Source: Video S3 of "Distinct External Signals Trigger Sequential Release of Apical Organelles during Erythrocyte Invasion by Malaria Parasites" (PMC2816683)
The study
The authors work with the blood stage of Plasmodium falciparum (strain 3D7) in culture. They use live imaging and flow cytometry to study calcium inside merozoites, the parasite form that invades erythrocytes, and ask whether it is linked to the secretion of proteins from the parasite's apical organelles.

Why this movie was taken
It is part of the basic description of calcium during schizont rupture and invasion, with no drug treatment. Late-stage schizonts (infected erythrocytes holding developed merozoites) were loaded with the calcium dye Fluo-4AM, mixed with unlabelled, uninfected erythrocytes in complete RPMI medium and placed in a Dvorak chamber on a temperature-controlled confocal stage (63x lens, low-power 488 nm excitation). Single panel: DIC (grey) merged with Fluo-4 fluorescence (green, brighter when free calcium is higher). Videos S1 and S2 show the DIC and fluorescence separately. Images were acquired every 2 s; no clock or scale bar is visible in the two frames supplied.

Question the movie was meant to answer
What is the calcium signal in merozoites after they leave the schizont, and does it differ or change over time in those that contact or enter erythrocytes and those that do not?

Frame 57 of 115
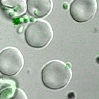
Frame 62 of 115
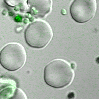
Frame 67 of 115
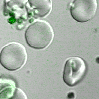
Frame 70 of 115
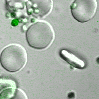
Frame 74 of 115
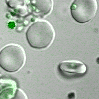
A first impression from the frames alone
The clearly engaged merozoite loses Fluo-4 in steps, first before its host deforms. The merozoite is fluorescent at first contact, dims by frame 62 while the host is still smooth, stays weak during folding, partly recovers and is near background in the crenated cell. Residual body and other merozoites stay fluorescent, so uniform bleaching is unlikely. This could mean that secure attachment lowers calcium, with high calcium belonging to the searching stage. That order is inferred from one parasite, and its transmitted-light appearance changes with the first drop, so focus is a real alternative.

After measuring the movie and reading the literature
Invading parasite dims; early step may be focus
One malaria parasite attached to a red cell loses calcium-dye signal as it invades, as the paper already reports for this same parasite, but its early drop before the red cell folds comes with a wider, more blurred spot and so cannot be read as a calcium step.

Two deciding tests cannot be run on these files: a calcium-insensitive or ratio signal, and a z-stack. The cause of the dimming is therefore untested. Everything below concerns one merozoite that folds its host in one recording, with one other isolated merozoite as control.

The dimming is there. In Video S2, the separate fluorescence channel, the signal falls from 607 (frames 56-59) to 356 (60-65), before folding at frame 66, returns to about 497 at 75-80 and ends near 259; empty places give about 9. The first reader's starting point needs correction: at first contact, frame 53, the parasite is nearly dark and white in DIC, and only brightens at 54. Whether there are distinct steps depends on the aperture.

The first drop is probably mostly a change of height, tilt or shape. Its peak falls 56%, but the spot widens from 1.78 to 2.34 pixels and the fitted total falls 24%; a wide aperture shrinks the drop from 51% to 24%. Simulated spots that only dim do not widen under the same tracking. DIC changes in the same frame, and the spot narrows again at the rebound. Both merozoites followed show large reversible dimming when their DIC image blurs. Static objects hold steady, so this is local.

One result cuts against the simple focus account. In the control merozoite, DIC-white frames are dimmer but not wider. Focus loss therefore need not widen a spot, so tilt or elongation may matter more, and a compact spot does not prove good focus. I withdraw that argument for the late decline.

The late decline is 61% in fitted total and similar in every aperture. The control, attached to a host that does not fold, loses 28% in comparable grey frames, few of them and some near the edge, against 57% for the target in the same aperture. Bleaching probably contributes but is unlikely to be all. Calcium is a reasonable cause of the excess; entry into the cell or displacement in depth is not excluded.

The source paper already has the main claim. Figure 1 follows this parasite, 401, 300, 162, 83, a steeper fall than mine. Figure S2 shows three of three invading traces falling, Figure 6 shows calcium returning near baseline on glycophorin A, and the Discussion links them. Only the dip, rebound and order before folding are extra, and these are the least secure part.

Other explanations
A. Calcium drops on secure attachment, before deformation. For: steps at r=3.5, 24% residual, the paper's model and its flow cytometry (Figure 6B, D). Against: widening, aperture dependence, rebound, same-frame DIC change. As main cause of the first step, about 20%.
B. Bleaching or dye loss. For: the right-hand merozoite, attached to a host that does not fold, also fades: aperture sum 714 to 516 in DIC-grey frames (-28%; 13 and 5 frames; the late Gaussian fit failed, sigma 3.54±0.75, and some frames lie near the image edge); fitted total 793±52 to 493±40 with mixed focus (-38%). Against: cannot rebound or act in one frame; target loses 57% in the same aperture; residual body 2831 to 2645 over frames 75-115. Probably a partial contributor to the late loss (about 50%).
C. Whole-field focus or laser change. Rejected: static fluorescence 20.2 v 20.7, debris edge 40.1 v 40.8 (frames 54-59 v 60-65).
D. Light loss or z displacement on entering the red cell, frames 81-104: untested, not excluded.
E. Last disappearance at frame 105 coincides with host crenation; calcium or leaving the plane, undecided.

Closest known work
PMC2816683 (source, opened) is nearest: same merozoite, same fall, same explanation. Left as new: only the dip and rebound, its order before folding, and the spot-width warning, each from one merozoite.
PMC4687929 (opened at passages): cites that receptor-adhesin binding restores cytoplasmic calcium and triggers rhoptry release; no dimming trace in the passage read.
PMC4344246 (opened at passages): Fluo-4 in the erythrocyte, punctate signal 3.5 s before invasion on average; a rise, other compartment.
PMC5333951 (opened at passages): EBA-175 raises calcium uptake of erythrocytes; different cell.
PMC7439480 (opened at passages): phosphoproteomics of merozoites in different ionic conditions; no such imaging in the passages read.
The Toxoplasma paper cited by the source was not opened.

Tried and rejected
- Whole-field focus or excitation change: rejected.
- Bleaching as cause of the steps: rejected by the rebound.
- Noise or tracking jitter as cause of the widening: rejected by simulation.
- My own earlier argument that a compact late spot shows good focus: withdrawn, because DIC-white frames of the right-hand merozoite are compact yet dim.
- Right-hand merozoite track in a check lost it (frames 60, 65, 81); replaced by regional maximum. Fit of its late grey frames failed, aperture sums used.
- Tight aperture alone as evidence of steps: rejected.
- Merozoites of the upper cluster: not measured, they overlap.
- Ten searches showed no independent dimming trace aligned to host deformation; open titles and abstracts only.

